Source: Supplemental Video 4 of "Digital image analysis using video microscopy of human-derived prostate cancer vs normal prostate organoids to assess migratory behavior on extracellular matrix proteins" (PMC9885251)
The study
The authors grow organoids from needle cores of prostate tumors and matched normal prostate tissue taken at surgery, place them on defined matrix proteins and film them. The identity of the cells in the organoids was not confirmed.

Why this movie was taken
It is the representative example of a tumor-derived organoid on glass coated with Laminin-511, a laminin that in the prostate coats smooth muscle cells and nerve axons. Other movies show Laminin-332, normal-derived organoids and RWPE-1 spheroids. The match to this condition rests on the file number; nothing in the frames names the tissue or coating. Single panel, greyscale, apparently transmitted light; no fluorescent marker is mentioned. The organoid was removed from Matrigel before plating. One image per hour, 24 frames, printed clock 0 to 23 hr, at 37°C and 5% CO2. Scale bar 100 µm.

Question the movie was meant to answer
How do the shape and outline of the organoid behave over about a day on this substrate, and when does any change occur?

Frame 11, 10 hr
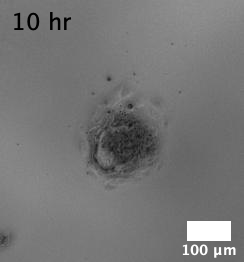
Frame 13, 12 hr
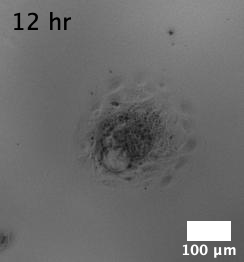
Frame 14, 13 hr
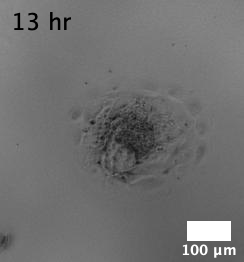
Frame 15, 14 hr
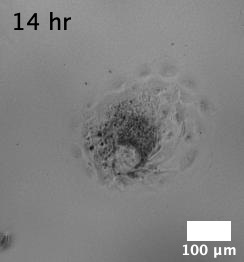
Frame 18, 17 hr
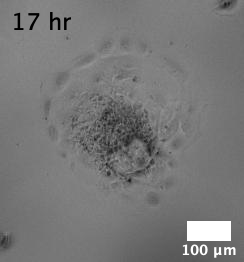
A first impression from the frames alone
A freely spreading prostate tumor-derived organoid rotates as one body for many hours. Seen: from 10 to 17 hr the pale pocket moves from the lower left of the core, to below it, to its lower right. The core's texture, the dark granules and the rim ovals go round counterclockwise in the same sense, while the core stays in place. Known: confluent epithelia rotate in confining patterns, and freely expanding T84 colonies can also rotate without confinement [PMC9943890]. The background mentions only shape and outline, so rotation is an unreported behavior here. Inference: cells share a polarity through intact junctions while gripping the laminin. The rotation might help feed cells from the pile into the sheet, or may simply be a by-product of aligned crawling.

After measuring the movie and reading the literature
A spreading prostate organoid slowly turns counterclockwise
While it flattens onto laminin-coated glass, one organoid grown from prostate tumor tissue turns counterclockwise for about 12 hours, although nothing visible confines it and a fixed mark on the glass stays still.

What could not be shown comes first. No cell is labelled and frames are an hour apart, so neither the crawling of single cells nor the cause of the turning can be tested. The other five movies contain no second sustained turn. "As one body" came out against the reader.

What is seen is a net counterclockwise turn of one organoid while it spreads. When each frame is rotated by trial angles and block-matched to the next, the best angle is counterclockwise in 12 of 12 intervals from frame 12 to 24, at 6 to 30 degrees per hour. Unrelated frame pairs scatter. From frame 14 the asymmetry exceeds those pairs in 10 of 10 intervals; at frames 12 and 13 it only equals their maximum, and interval 11-12 points the other way. Polar correlation of the inner core is positive in 15 of 15 intervals, about 152 degrees over frames 9-24; the middle ring is negative in 2 of 15. A synthetic turn is recovered and a mark on the glass stays within one pixel. A hand-followed dark granule goes about 219 degrees around the core in 11 hours, if the hourly links are right.

The motion is sheared. Of 64 overlapping sector measurements, 47 are counterclockwise, 6 zero and 11 clockwise. The outer ring outruns the core only around frames 14 to 18.

The tumor organoid on Laminin-332 turns clockwise for five intervals, only two beyond the main movie's null range, and then gives mixed values. The normal organoid on Laminin-511 seems to circulate by eye, but measures 7 positive, 6 negative and 3 zero of 16. The remaining three had only a method that failed its larger control. Chance handedness and a link to tumor or laminin are therefore not claimed.

Collective crawling with a shared tangential bias is the best inference (0.8); shear from uneven spreading is the main rival (0.12). Junctions are plausible from E-cadherin staining of another organoid. Feeding of cells into the sheet is untested.

The source paper measures circularity and area and does not report rotation. The behavior is known: unconfined T84 colonies rotate in either direction, and human mammary organoids rotate in gel. Searches of open titles and abstracts returned no patient-derived prostate organoid rotating while it spreads. What remains new is the tissue, the passage from 3D to a sheet, and turning at about 200 micrometres, where T84 rotation vanishes near 60. It is one case of a known kind, and many organoids with labelled nuclei at short intervals would be needed to know whether it is common.

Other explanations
1. Stage rotation or drift: about 0.01; speck at the frame edge fixed to 1 px. 2. Asymmetric spreading that shears the pile and gives partial apparent rotation: about 0.12; the uneven sectors speak for it, the 219 deg granule path and 12 of 12 same-sign intervals against. 3. Pocket opening and closing locally while nothing circulates: about 0.03; granule and core texture turn too. 4. Fluid flow turning the organoid: about 0.04; the organoid is spread on the glass and the stuck speck does not move, but flow was not measured and no freely floating debris was tracked. Within the favored explanation, rim cells dragging a passive core cannot be separated from all cells crawling together.

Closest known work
Nearest, PMC9943890 (opened at keyword passages): freely expanding T84 colon carcinoma colonies rotate persistently without confinement, clockwise and anticlockwise equally likely, with higher tangential velocity outside; angular velocity falls to essentially zero near 3000 um2 (60 um diameter). Same: unconfined, persistent, round colony. Differs: cell-line clusters on culture plates with low radial velocity; here a patient-derived prostate organoid flattening from 3D on laminin, with a textured core about 200-240 um wide (a check radius 46-53 px, scale read from the bar). What is left as new: this tissue, the 3D-to-2D transition, the size; one case. PMC10903482 (opened at keyword passages): alveoli of primary human mammary organoids rotate persistently, in 3D collagen. PMC12442610 (opened at keyword passages): cites coherent rotation of RAB5A-expressing 3D spheroids and studies spheroid wetting; the passages describe no rotation during spreading. PMC11285874 (opened at keyword passages): spreading aggregates with internal flows; rotation mentioned for confined monolayers. PMC10690954 (opened, keyword search only): pancreatic cancer spheres spreading, no match for rotation. Not opened, abstracts only: PMC6514079 (chicken gut organoids rotate in Matrigel), PMC4686989 (model of rotation under confinement).

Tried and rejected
Affine fit to small-window block matches: recovered a 15 deg control as 14, but a 30 deg control as 8, and one gap-8 null gave 10; not used as evidence, although it came out 10 of 12 counterclockwise. Its near-zero values for RWPE-1 and erratic values for normal-332 do not prove absence. Repeat in normal-511: a dark cell seems to go counterclockwise over about 20 h by eye, but matching of every fourth half-hour frame was mixed; rejected as a repeat. Chance handedness: only one brief opposite turn, too few to claim. Faster rim throughout: holds only around frames 14-18. Early clockwise turn: not claimed, shape change confounds it. First attempts that crashed: checks.

